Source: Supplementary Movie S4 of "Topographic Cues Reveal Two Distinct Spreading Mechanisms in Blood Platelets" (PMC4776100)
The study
The authors film isolated human blood platelets settling on fibrinogen-coated PDMS, either smooth or carrying a square lattice of holes (2.8 µm diameter, 1.1 µm apart, about 540 nm structure height). They follow cell area, outline and protrusions (filopodia, which are thin, and lamellipodia, which are broader) over time. Thrombin is added to trigger spreading; cells are kept at 37 °C and 5% CO2.

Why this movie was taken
It is one of the example recordings of a single platelet on the structured substrate. Left: overlay of the plasma membrane dye CellMask DeepRed (red) and the Alexa Fluor 488 fibrinogen coating (gray), which shows the holes. Right: the membrane channel alone, inverted, so stained membrane is dark. White arrows mark positions the authors follow. Images are rotated to align the lattice with the frame. One frame every 1.5 s, clock in hh:mm:ss, running to 00:09:36. Scale bar 5 µm.

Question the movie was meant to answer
What protrusions does this platelet make, and how does its edge behave where it meets the holes?

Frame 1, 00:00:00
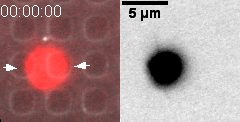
A human platelet is a cell fragment without a nucleus that circulates as a small disc and carries the actin, the spare membrane and the receptors it needs to seal a wound. Its integrin αIIbβ3 binds the fibrinogen coat. Thrombin, acting through PAR receptors, is known to raise calcium, drive actin assembly and switch more integrin to its high-affinity state, so the cell rounds up, pushes out filopodia and then fills in with lamellipodia. In other work, platelets on plain fibrinogen made this filopodia-to-lamellipodia step only partly, and thrombin restored it (PMC7281675). Here the coat is interrupted by holes wider than the 1.1 µm ridges separating them, so an advancing edge must follow the ridge, bridge the gap or dip into it. The experiment asks which it does.

At this moment the platelet has settled but barely spread. CellMask fills a compact, nearly round body about 4 µm across, so most of its membrane is still held in a thick central mass rather than a thin sheet. The body is centred on the ridge between two holes, covering much of one and a smaller part of its neighbour. Faint wisps on two opposite sides could be the first filopodia, but they are close to background, and the soft halo is probably out-of-focus membrane from the tall body. No lamellipodium is evident yet.

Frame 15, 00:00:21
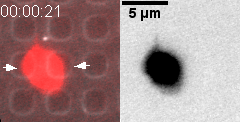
The platelet has started to polarise its protrusion, and on one side it goes from a thin process to a broader one within seconds. The wisps I doubted earlier now look like genuine filopodia. One persists over the ridge, thin and about 1 µm long. Opposite it, the margin first draws out to a faint-tipped point by 3–7 s, then from about 10–13 s widens into a paler lobe that remains at 21 s. The weak CellMask signal there suggests a thin sheet, so this is probably a first small lamellipodium, with branched Arp2/3-driven actin filling in around the filopodium's base. A low bleb is less likely but not excluded.

The lobe already overlaps the near rim of the next hole without obvious hesitation, though whether it bridges or dips cannot be told here. The thick body lengthens along the axis joining the two protrusions and shifts slightly sideways, one flank advancing as the other retreats, so it is still mostly reshaping rather than spreading all round.

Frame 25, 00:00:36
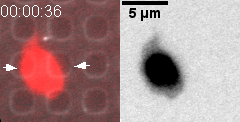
The platelet now builds a sheet at its second pole, which strengthens the idea that lamellipodia fill in beside existing filopodia. The persistent filopodium thickens at its base by 25–28 s. By 31 s a pale sheet, about 1.5 µm wide at 36 s, joins it to one flank only, leaving the filopodium as that sheet's edge. Probably branched actin assembles between the filopodium and the cell body where new integrin–fibrinogen contacts give it purchase, mostly on ridge here.

The opposite lobe advances about 0.5 µm and becomes more pointed, its tip now roughly 1 µm past the hole's rim. The rim therefore did not stop it, though its depth remains unknown. The saturated body narrows slightly, consistent with membrane being drawn into the sheets.

The platelet also shifts sideways as a whole, away from the central hole. The flank over that hole straightens and withdraws a further 0.5–0.7 µm, exposing about half of it, while the other flank creeps about 0.2 µm forward and stays partway across its own hole. Part of the withdrawal is the tall body itself moving over; whether weak adhesion over the gap or pull from the sheet on the other side drives it cannot be decided.

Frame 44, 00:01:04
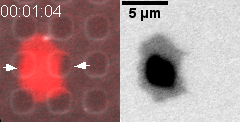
The platelet is now turning stored membrane into thin sheet. The first sheet spreads to both sides of its filopodium and reaches its tip by about 51 s, so the filopodium is no longer distinct; this is probably branched actin overtaking the bundle. The sheet now extends about 2 µm beyond the body, while the saturated mass shrinks, consistent with membrane being drawn outward.

The flank over the central hole keeps withdrawing until about 50 s, then turns. From about 55 s two new points grow there: the upper one runs along the hole's upper rim, and the lower one crosses the ridge below and just overlaps the next hole. Between them the margin stays back and curves inward, about 0.4 µm deep by 64 s. That favours an edge held taut between two arms across the gap, though lack of adhesion there could also stall it.

The opposite flank does something similar but faster: a notch about 0.4 µm deep opens over its hole at 60 s and fills within about 6 s, so a gap need not hold an edge back for long. A tiny spike at the lower rim of that hole at 51–55 s disappears. The opposite lobe loses its early point, and its tip now lies nearer the ridge between two holes.

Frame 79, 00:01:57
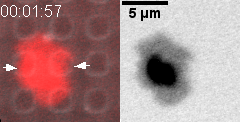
The platelet crosses a hole in two steps: it sends arms along either side of the gap, then fills between them with sheet. The arm at the upper rim of the central hole extends into a thin filopodium, its faint tip about 1 µm beyond the sheet by 82 s, while the margin over the hole bows further inward, about 0.75 µm deep near 73 s. From 82–90 s that margin advances, covering most of the hole by 108 s and nearing the far rim at 117 s. By then the arm's tip has angled across the hole's upper far corner, so the arm does not stay strictly on ridge. The arc was therefore a delay, not a lasting block. Probably, actin branching from the arms pushed the sheet across; whether it is suspended or follows the hole wall remains unresolved.

The same order repeats at the lower pole, where an inward notch over another hole, about 0.4 µm deep at 90 s, fills into a broad, rounded lamellipodium. Inward curves are not confined to holes: between the upper pole and the upper arm, sheet pulls back at 85–90 s on ridge, leaving the pole pointed, and refills by about 108 s. The opposite flank still curves inward over its hole between its corners. The thick body keeps shrinking and elongating, consistent with membrane feeding the sheets.

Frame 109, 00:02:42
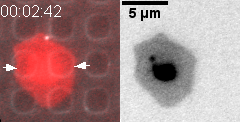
The platelet joins its separate arms into one continuous lamellipodium, and its outline becomes roughly polygonal, with most corners on ridge. The flank beyond the central hole finishes its crossing: its upper arm makes a pointed tip at the hole's upper far corner at 2:04–2:19, then between about 2:10 and 2:40 sheet fills the inward curve below it and passes the far rim. Probably actin pushes this edge out from the arms until membrane tension straightens it. The opposite flank catches up less: it now covers most of its hole but still bows slightly inward between ridge-borne corners. The lower notch closes to a straight edge cutting across another hole's corner. On the other side of the lower pole the margin spans a further hole as a smooth diagonal, so an edge over a gap is not always scalloped.

The thick body shrinks to about 2.6 by 1.8 µm and turns to lie across the cell, but it is still elongated, not round; sharper focus from about 2:30 may exaggerate the shrinkage. Its tapering end thins, leaving a small CellMask-rich spot distinct from 2:27, perhaps a membrane fold, open canalicular membrane or clustered granules.

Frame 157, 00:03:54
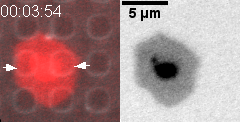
The platelet has nearly stopped gaining area and is now remodelling its edge over the holes. The flank that had lagged first bows inward more deeply, with a notch of roughly 0.3 µm between its ridge-borne corners, deepest at about 3:06–3:18. It then fills, becoming smooth by 3:36–3:42 and staying so at 3:54, which repeats the delayed crossing already seen on the other flank. There, the corner beyond the central hole creeps a few tenths of a micrometre farther along the ridge.

Over the lower hole beside this flank, the margin fluctuates on a smaller scale while gaining about 0.2 µm overall: its notch is deepest at 3:06, shallower at 3:18 and 3:42, and slightly deeper again at 3:30 and 3:54. These swings are only 0.1–0.15 µm, near what the image can resolve. Actin pushing and membrane tension are probably close to balanced there, though contractility could also pull the edge back.

The thick body barely shrinks, so membrane release has slowed too. The separate CellMask-rich spot dims and merges with the body's edge, but focus softens steadily over the same period, so this does not show that it was drawn inward.

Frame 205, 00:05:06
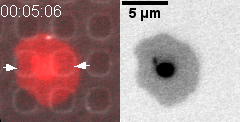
The platelet holds its area roughly steady but keeps redistributing its edge, and crossing a hole proves reversible. The lagging flank, smooth at 3:54, gives way over its hole by 4:18–4:30. At 4:48–4:54 it has a notch about 0.4 µm deep between its two ridge-borne corners, and by 5:06 the lower part has refilled while the upper part still lies about 0.3 µm back. I read the earlier filling as a completed crossing, but it was one phase of a fluctuation. The corners move much less, which supports adhesive anchoring on ridge and weak hold over the gap; actin push probably alternates with contractile pull or membrane tension.

The flank beyond the central hole instead advances and rounds. Its pointed corner blunts as lamellipodium fills the ridge just above it, toward the upper pole, by about half a micrometre at 4:45–5:00. Continuous fibrinogen there may stabilise the advance, but this same stretch of ridge had stayed unfilled for more than two minutes, so adhesion alone does not decide when sheet moves in. The lower notch beside the lagging flank straightens.

The thick body becomes smaller and rounder, though blur until 4:42 and sharper focus afterward exaggerate this. The CellMask-rich spot is distinct beside it again once focus returns.

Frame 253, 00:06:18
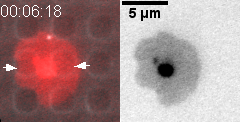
The platelet now withdraws sheet over several holes at once while keeping its grip on the ridges, so its lagging side becomes scalloped. The partly refilled flank reopens: a narrow notch lies just below its upper corner at 5:18, reaches about 0.5 µm by 5:24–5:42 and is still about 0.4 µm deep at 6:18. The ridge-borne corners on either side stay put and round into lobes. From about 6:03 the margin over the lower hole beside this flank also retreats by roughly half a micrometre within about 15 s, and by 6:18 a shallower dent faces the hole above.

Arcs between fixed points fit a poorly adherent edge pulled in by membrane tension or actomyosin contraction, with integrin–fibrinogen contacts probably holding the lobes; locally weaker actin assembly could look the same. The opposite flank stays smooth, its margin past the central hole's far rim and on ridge. That fits a crossing lasting once the edge gains fibrinogen beyond the gap, but the margin below it lies over another hole and is just as steady, so lack of ridge is not enough to make an edge withdraw.

The thick body changes little, and its dimmer neighbouring spot coincides with a focus shift from 5:54. With that shift a compact bright patch of fibrinogen signal shows within the body's footprint on the ridge, perhaps fibrinogen the platelet has gathered or taken in.

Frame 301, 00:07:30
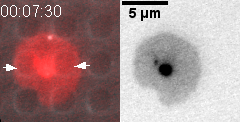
The platelet refills the side it had just scalloped, so the withdrawal was another reversible phase and not the start of lasting retraction. Between the ridge-borne corners, the notch over the lagging hole becomes shallow by 6:42, is briefly clearer at 6:54, closes by 7:06 and bows outward by 7:30, with the margin near the far rim. The dent facing the hole above also smooths out, though blur around 6:30 hides when this began. Actin assembly has probably regained the advantage over tension or contraction, spreading sheet between corners that kept their grip.

The notch over the lower hole stays open, so recovery is local. That gap may offer too little adhesion for an advance to hold. The opposite flank remains smooth on ridge, still consistent with fibrinogen beyond a hole stabilising a crossing. The lagging edge has only just reached such support, so its hold is untested. The thick body shrinks only slightly, so the refilling probably needs little stored membrane.

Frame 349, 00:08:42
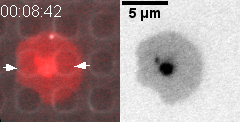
The platelet now holds most of the crossing that it had repeatedly lost, and total area barely changes. Sheet on the lagging flank still covers nearly all of its hole at 8:42, with the margin close to the far rim. A small nick opens near the lower part of that hole at 7:54–8:00, is largely gone by 8:18–8:30, and a similar shallow one returns at 8:42. These are only about 0.2–0.3 µm deep, against roughly 0.5 µm earlier. Edge fluctuation therefore continues but is smaller, probably because fibrinogen at the rim lets integrins catch each advance; weaker contraction could look the same, and a minute is a short test.

The notch over the lower hole stays open but is slowly regained, from about 0.6 to 0.4 µm deep, as it changes from a step toward a diagonal. The opposite flank stays smooth, and so does the margin below it, although that stretch runs over a hole. Lack of ridge alone therefore does not decide where this platelet's edge fluctuates. The thick body hardly changes once dye fading is allowed for, so little stored membrane is being released.

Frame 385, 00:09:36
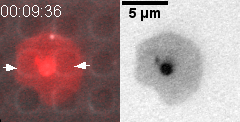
The platelet reopens and refills its lagging edge once more, so by the end of the recording it is still remodelling without clear net spreading. The shallow nick near the lower rim of that hole deepens from 8:48 to about 0.5 µm at 9:00–9:06. Meanwhile the ridge-borne corner below it sharpens and pushes slightly outward, which accounts for part of that depth. The nick shrinks by 9:12, closes by 9:18 and the edge stays nearly smooth through 9:36. I judged these fluctuations smaller in the last note, but this one rivals the earlier notches, though it is narrower and lasts only about half a minute.

Actin probably keeps pushing from the ridge-held corner while tension or contraction pulls at the unsupported edge; a local lapse in assembly would look similar. The notch over the lower hole changes shape but never fills, and the opposite flank holds. In this platelet the deep, repeated late notches fall over two holes on one side, while the smooth margin crossing a third hole shows that a gap does not have to destabilise an edge. Whether the sheet bridges or lines the holes stays unresolved.

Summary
Thrombin-activated platelets are known to spread by actin-driven protrusion, integrin αIIbβ3 binding to fibrinogen, and release of stored membrane. This platelet starts as a compact body about 4 µm across, centred on the ridge between two holes (0:00). A thin filopodium and a small, pale lobe distinguish its two poles by 0:21, and sheet then absorbs the filopodium by about 0:51. Meanwhile the cell shifts sideways, withdrawing from much of the central hole until about 0:50. From 0:55 two new points flank that hole while the margin between them lags, most deeply (about 0.75 µm) near 1:13. Sheet fills most of the gap by about 1:57, and by 2:42 a continuous, roughly polygonal lamellipodium surrounds a shrinking body. Area rises from about 24 µm² at 0:36 to 41 µm² at 3:54, then only to 43 µm². Afterward the platelet remodels: its lagging flank repeatedly withdraws and refills over its hole, is scalloped at 6:18 and smooth at 9:36, while ridge-borne corners largely stay put. One notch over a lower hole opens abruptly from about 6:03 and never fills again. Probably actin assembly pushes between adhesive anchors while tension or contraction pulls back. The lattice drifts by about 0.6 µm, so only movement relative to the holes is informative.

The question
The platelet makes a few short-lived filopodia or pointed arms, then mainly lamellipodia that fill in around them. At holes, arms first advance along or near the rims, the edge curves inward over the gap (1:04), then often fills across (1:57–3:54). Crossing can last, as on the flank beyond the central hole, or reverse: the opposite flank reopens to about 0.4 µm by 4:54, is only partly refilled at 5:06, is scalloped at 6:18, bows outward at 7:30, reopens at 9:00 and is closed at 9:36. A third behaviour is a smooth, steady diagonal margin lying over a hole beside the lower pole for about seven minutes. The movie answers clearly for protrusion type and lateral edge movement, but only partly overall. It cannot show whether sheet bridges or lines a hole, and one cell cannot prove the holes cause the fluctuations: two platelets from the same study, shown without a lattice, also move their edges by comparable or larger amounts, one of them with deep concave arcs.

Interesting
1. The two flanks differ in stability: the one that gains ridge beyond its hole holds, while the lagging edge fluctuates. Fibrinogen beyond the gap may lock in a crossing. But the margin spanning the hole beside the lower pole is as quiet as ridge-borne edge without reaching the far rim, so support beyond the gap is not the whole explanation. Confident in the pattern, not in the cause. Test by varying hole width, coating only ridges, or partially blocking αIIbβ3 while imaging actin.

2. Notches open locally, without whole-cell retraction, even after area plateaus. This could mean local contractile pulses or lapses in actin assembly. The fluctuations are clear; their mechanism is not. Test with Lifeact and myosin imaging, blebbistatin or Arp2/3 inhibition, and comparison of matched edges on smooth PDMS.

3. Fibrinogen signal becomes compact within the thick body's footprint from about 5:54 and later resolves into two spots that move with the body rather than the lattice. The platelet may be gathering or taking up coat, but the spots sharpen with a focus shift, and leakage between channels is not excluded. Low confidence. The body's place over the ridge is no evidence of centring, since it started there. Test with z-stacks, an unlabelled coat as control, and granule or uptake markers, which could also identify the small CellMask-rich spot beside the body.

